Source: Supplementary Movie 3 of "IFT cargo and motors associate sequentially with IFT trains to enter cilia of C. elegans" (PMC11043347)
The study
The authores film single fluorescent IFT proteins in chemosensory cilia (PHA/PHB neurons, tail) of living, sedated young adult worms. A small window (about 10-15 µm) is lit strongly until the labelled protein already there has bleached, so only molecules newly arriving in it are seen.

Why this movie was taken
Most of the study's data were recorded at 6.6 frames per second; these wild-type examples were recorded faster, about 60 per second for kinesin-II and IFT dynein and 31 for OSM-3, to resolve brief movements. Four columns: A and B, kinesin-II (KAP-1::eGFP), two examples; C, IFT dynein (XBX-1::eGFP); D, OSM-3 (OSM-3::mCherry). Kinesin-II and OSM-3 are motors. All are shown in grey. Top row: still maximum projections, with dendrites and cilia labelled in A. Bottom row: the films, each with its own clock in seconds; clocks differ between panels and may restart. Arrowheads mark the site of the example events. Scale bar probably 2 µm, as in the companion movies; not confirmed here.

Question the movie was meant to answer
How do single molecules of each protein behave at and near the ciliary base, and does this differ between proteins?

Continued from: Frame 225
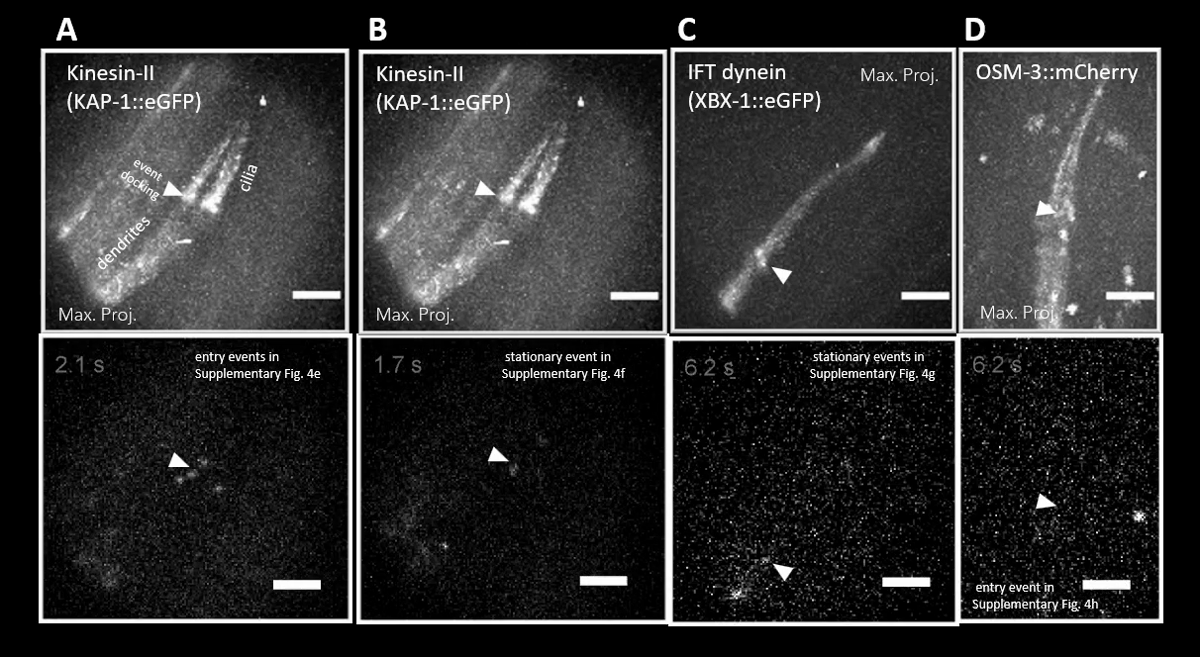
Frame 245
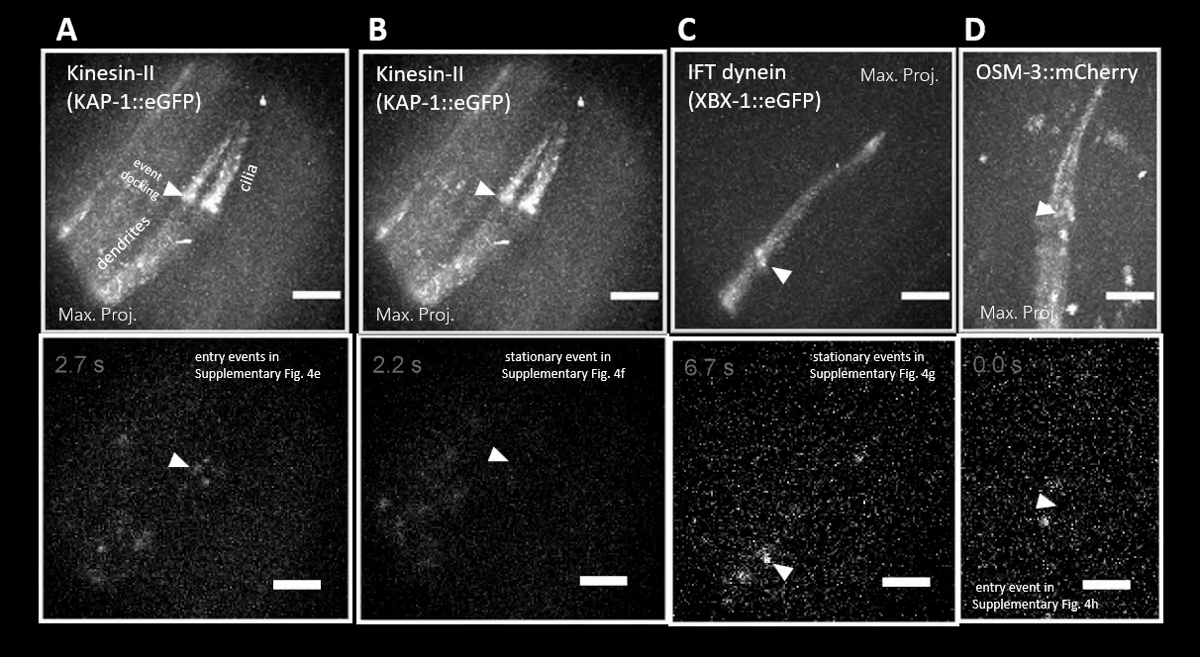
IFT dynein at the ciliary base is at the end of its long pause, while more dynein appears along the cilium. The XBX-1 point stays on the mark throughout, and by 6.7 s any shift outward is still within error. A new dynein spot appears about 2.2 µm inside (if the bar is 2 µm) at about 6.55 s; its entry was not seen. The outer dynein continues from about 5.3 to 5.85 µm, near 1.1 µm/s. These are three separate molecules on one cilium, too far apart to be one motor running.

OSM-3 is only diffuse below its base at 6.3–6.6 s, and then the film restarts. The replay opens with a compact OSM-3 spot just on the dendritic side of the mark, earlier than the entry already described and probably another molecule.

The first kinesin-II replay shows the leading motor now about 0.65 µm inside with a second motor behind it near the base, while the rest of the crowd disperses. In the second, the mark is reoccupied from about 2.25 s.

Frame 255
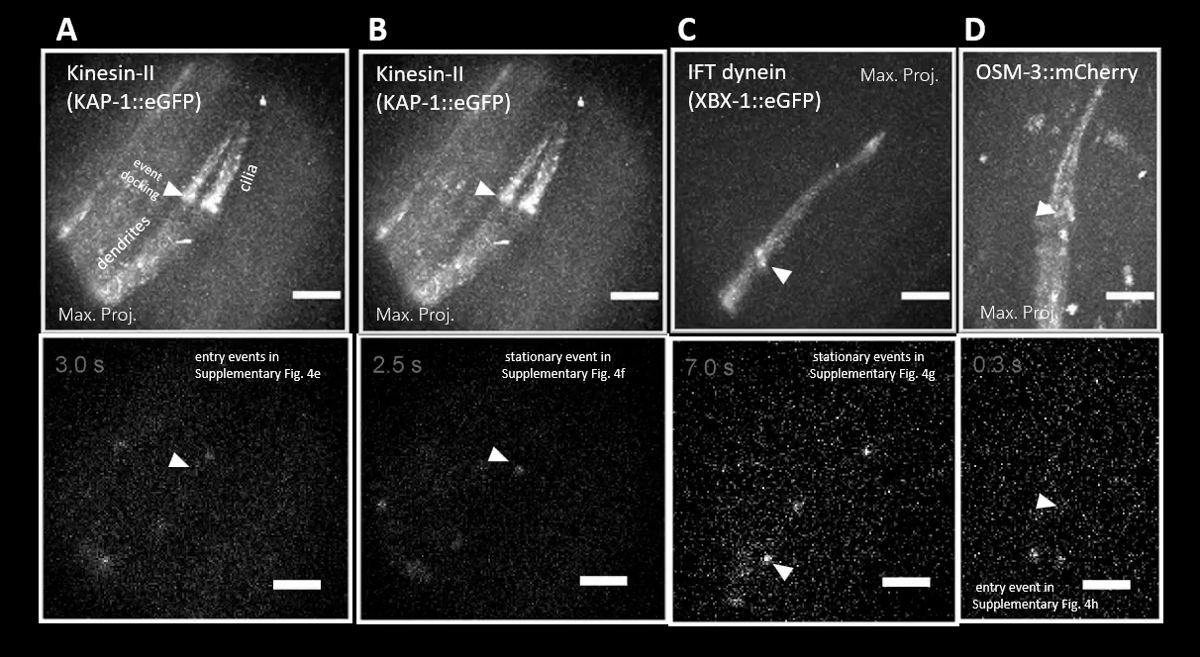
IFT dynein begins to leave the ciliary base, so a docked molecule turns into cargo on the move. After more than a second at one place, the XBX-1 spot shifts outward by just under 0.1 µm by 7.0 s (if the bar is 2 µm). The shift is small but steady, while before it the molecule kept its place to about 0.03 µm. This fits a train that has finished assembling and started into the transition zone.

The other two dyneins move in the same direction. The middle one goes from about 2.35 to 2.6 µm, near 0.8 µm/s, and the outer from about 5.85 to 6.2 µm, near 1.1 µm/s. This looks like outward IFT, slowest at the base and faster beyond, although the three are different molecules.

In the replay, OSM-3 diffuses about 2 µm down the dendrite by 0.3 s.

The kinesin-II replays show the leading motor nearing 0.8 µm inside with the second behind it, and the repeated capture at the other mark.

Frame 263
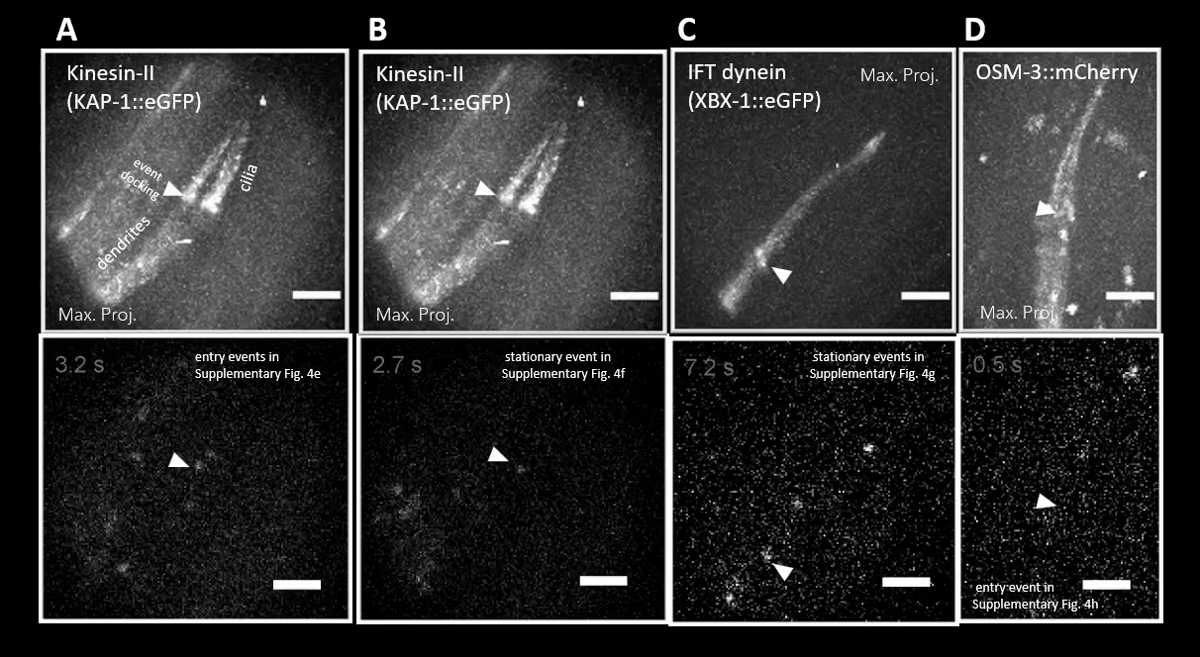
Three IFT dyneins are advancing along one cilium at once, at paces that depend on where they are. The outermost XBX-1 spot moves from about 6.2 to 6.4 µm past the mark (if the bar is 2 µm), despite dim moments, and the middle one edges on to about 2.65–2.7 µm. The dynein at the base creeps to about 0.1 µm, slower than either. From other work, trains slow in the transition zone and kinesin-II gradually hands over to the faster OSM-3 (PMC5331336), which would account for this order. Here each is a single example, and no train or zone marker is shown.

OSM-3 in the replay is diffuse in the dendrite and fades by 0.5 s. The bright point then lies beyond the cilium's outline, so I do not count it as entry.

The kinesin-II replays show the two motors in the first cilium still creeping inward one behind the other, and the motor at the second mark just before it undocks.

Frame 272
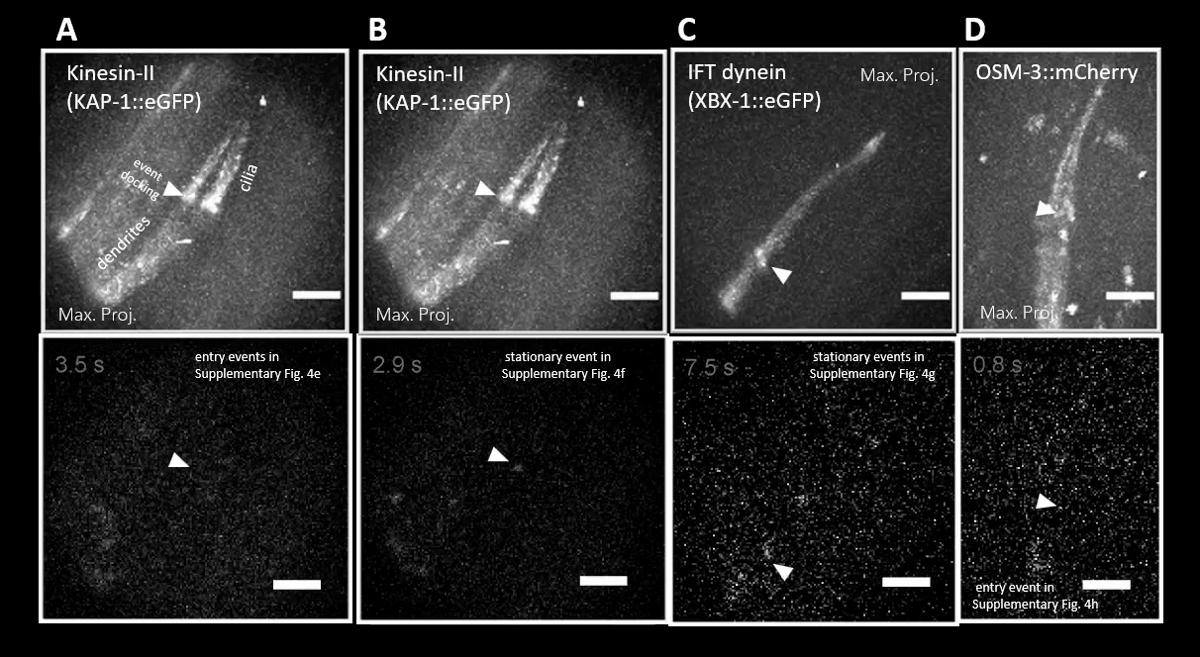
IFT dynein enters the cilium from the base where it had waited. The XBX-1 spot reaches about 0.17 µm past its docking site (if the bar is 2 µm) by 7.45 s, moving at roughly 0.2 µm/s, then is lost at about 7.5 s, probably by bleaching or detachment. It was followed for over 2 s, through a pause of about 1.2 s and then slow outward movement.

The outer dynein moves from about 6.4 to 6.7 µm, still near 1 µm/s, and the middle one from about 2.7 to 2.95 µm. All three movements are outward, so the sample as a whole is not obviously drifting: earlier, the base molecule stayed fixed while the outer one travelled.

OSM-3 in the replay reappears about 2 µm down the dendrite at 0.6–0.8 s as a diffuse, changing patch.

The first kinesin-II replay shows both entering motors lost, and in the second the mark is briefly revisited at 2.9 s.

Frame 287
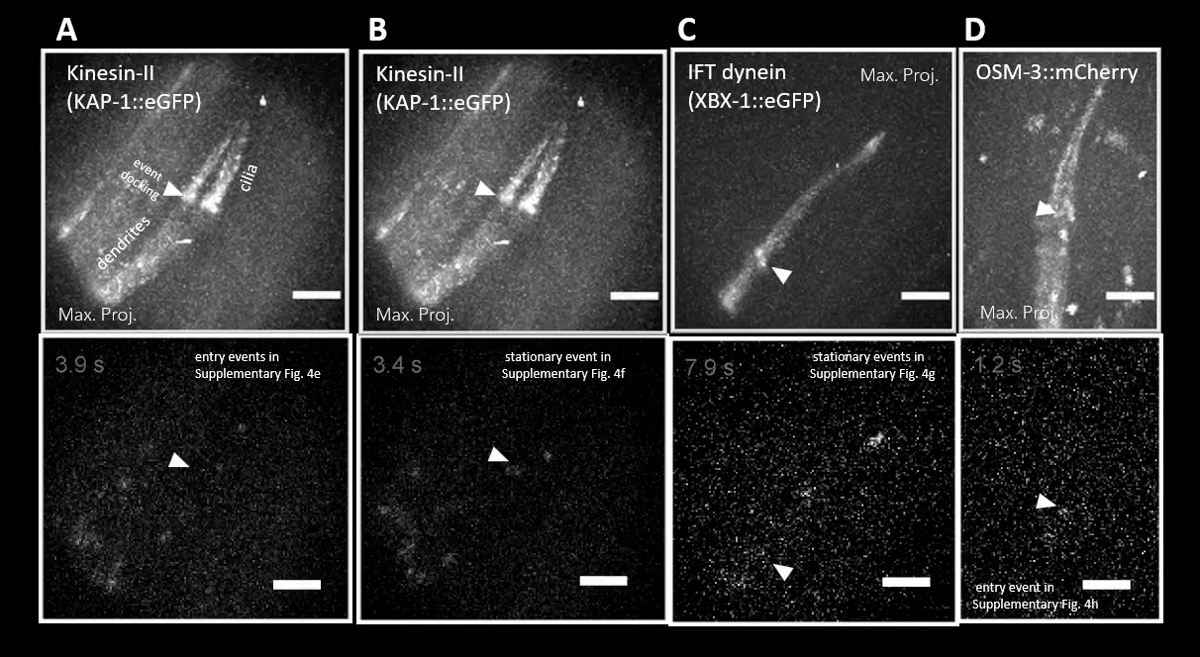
IFT dynein reaches the end of its cilium and stops there. The outer XBX-1 spot covers its last 0.25 µm or so and comes to rest about 7 µm past the mark (if the bar is 2 µm) by about 7.85 s, near the cilium's tip in the projection. It can be followed back to about 4.2 µm out at 4.6 s, so this is delivery by outward transport, not chance binding. From other work, trains are taken apart and rebuilt at the tip for the return trip. The brightness changes could mean a second molecule, but position is continuous.

The middle dynein keeps travelling, from about 3.0 to 3.3 µm, near 0.8 µm/s. The base is now empty of compact signal, with mobile dynein below it.

OSM-3's docking recurs in the replay: a compact spot appears beside the mark at about 1.1 s and is already shifting into the cilium at 1.2 s.

The kinesin-II replays show the motors advancing slowly in the neighbouring cilia.

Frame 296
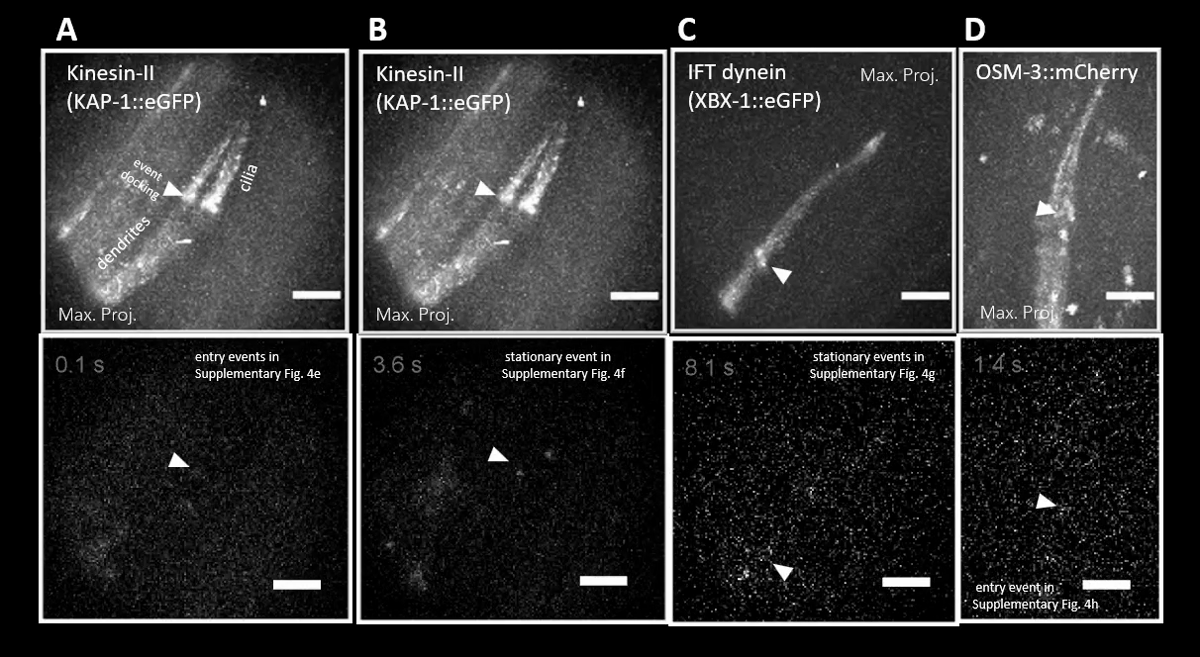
IFT dynein pauses at the ciliary tip and then vanishes. The XBX-1 spot about 7 µm past the mark (if the bar is 2 µm) makes no further advance from about 7.85 s, and is lost by 8.1 s. It was still for only about a quarter of a second, with no return run, so it probably bleached or left its train at the tip; turnaround is not shown. The middle dynein shows what still-moving cargo looks like beside it, going from about 3.3 to 3.5 µm without a break. Mobile dynein gathers again around the base and just below it.

OSM-3, in the replay, advances from about 0.1 to 0.2 µm past its mark between 1.2 and 1.4 s. It flickers but holds its line, so the fading beside the mark comes partly from departure into the cilium. Other OSM-3 signal in the dendrite below is spread and mobile.

Kinesin-II adds nothing new: the first film restarts again, and the second replays the motor advancing in the neighbouring cilium.

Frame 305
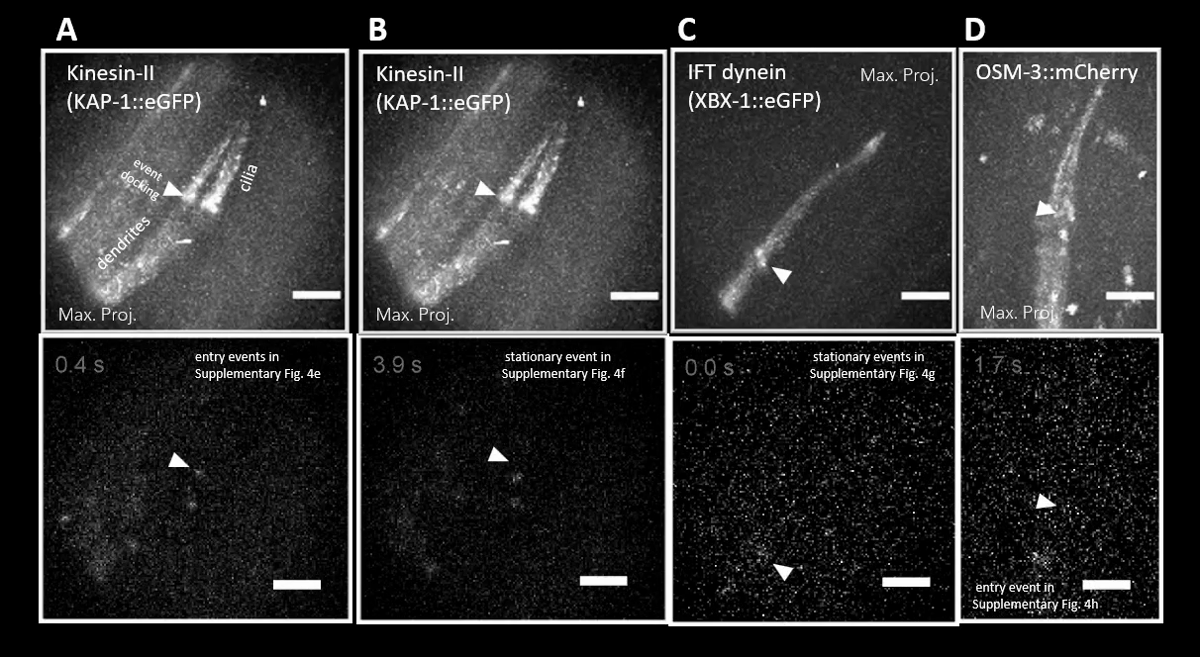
OSM-3 is entering the cilium again in the replay, which shows how its signal leaves the base. The spot moves from about 0.2 to 0.45 µm past the mark (if the bar is 2 µm) between 1.4 and 1.7 s, roughly 0.8 µm/s. Separate OSM-3 gathers about 2 µm down the dendrite by 1.7 s, spread and shifting, so the mobile pool and the transported motor are seen together.

Dynein collects loosely around its base and on the dendritic side until the film restarts. It stays spread and shifting, a mobile reservoir more than a firm capture. The middle dynein ends near 3.5 µm out, still moving outward, after about 1.6 s of steady travel.

Kinesin-II only replays. The first film again shows a motor docking beside the mark at 0.2 s, while a second spot wavers about 1.5 µm away on the dendritic side for most of 0.1–0.4 s. That one shifts to and fro by a few tenths of a micrometre, so it is probably a slowly diffusing or loosely held motor below the base.

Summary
From other work, IFT trains assemble at the ciliary base: kinesin-II and then OSM-3 drive them out, with dynein as cargo. Here, mobile molecules on the dendritic side dock at the base, and some are then carried into the cilium (distances if the bar is 2 µm).

In the first kinesin-II example, a motor docks at 0.2 s and creeps nearly 0.9 µm inward at about 0.3 µm/s until about 3.25 s; a second probably follows from about 1.9 s. In the second example, kinesin-II docks at 1.1–1.5 and 2.25–2.7 s and more briefly later, and blurs back toward the dendrite between captures.

Dynein is fixed at its base at 2.65–4.1 s. Another arrives at 5.25 s at the same place, pauses about 1.2 s and creeps inward until about 7.5 s. Two more travel outward, one from about 4.2 to 7 µm, stopping near the tip.

OSM-3 docks at about 1.1 s and runs to about 5.5 µm by 5.6 s. The films then replay.

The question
The movie answers in part. All three proteins have a mobile pool below the base, and single molecules become compact and docked there. Kinesin-II and dynein arrive by what looks like diffusion (B by 0.8 s, C at 5.1–5.3 s).

Afterwards they differ. Dynein can wait a second or more before moving (C at 5.8 and 7.2 s). Kinesin-II may enter slowly after only a short wait (A at 1.8 s) or dock and undock (B at 2.7 s). OSM-3 moves off with no pause longer than about 0.1 s, as if it joined a moving train (D at 1.4 s).

That difference is tentative: these are selected single examples, with another fluorophore and a slower frame rate for OSM-3. No train is labelled, so train binding is inferred. Bleaching could cut short any track.

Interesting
1. OSM-3 appears to join a moving train, whereas dynein boards early and waits (D, 1.1 s; C, 5.25–6.5 s). Confidence is moderate, from one event each. Filming each motor singly with a labelled train protein would show whether the train was already moving.

2. Kinesin-II is repeatedly captured within about 0.3 µm, and sharp spots turn into blurred ones on the dendritic side (B, 1.5 and 2.7 s). I am fairly confident this is undocking, since bleaching would leave nothing behind. Failed loading and a reversible docking site both remain possible; a train label would separate them.

3. Outward speed changes along the cilium. OSM-3 quickens from about 0.8 to 1.4 µm/s; dynein creeps at about 0.2 µm/s on leaving the base, and other dyneins move at about 0.8–1.1 µm/s farther out before one stops at the tip (C, 7.9 s). This fits slow passage through the transition zone and handover to OSM-3. Confidence in the movement is high, in the cause moderate. A transition-zone marker, and OSM-3 filmed without kinesin-II, would test it.

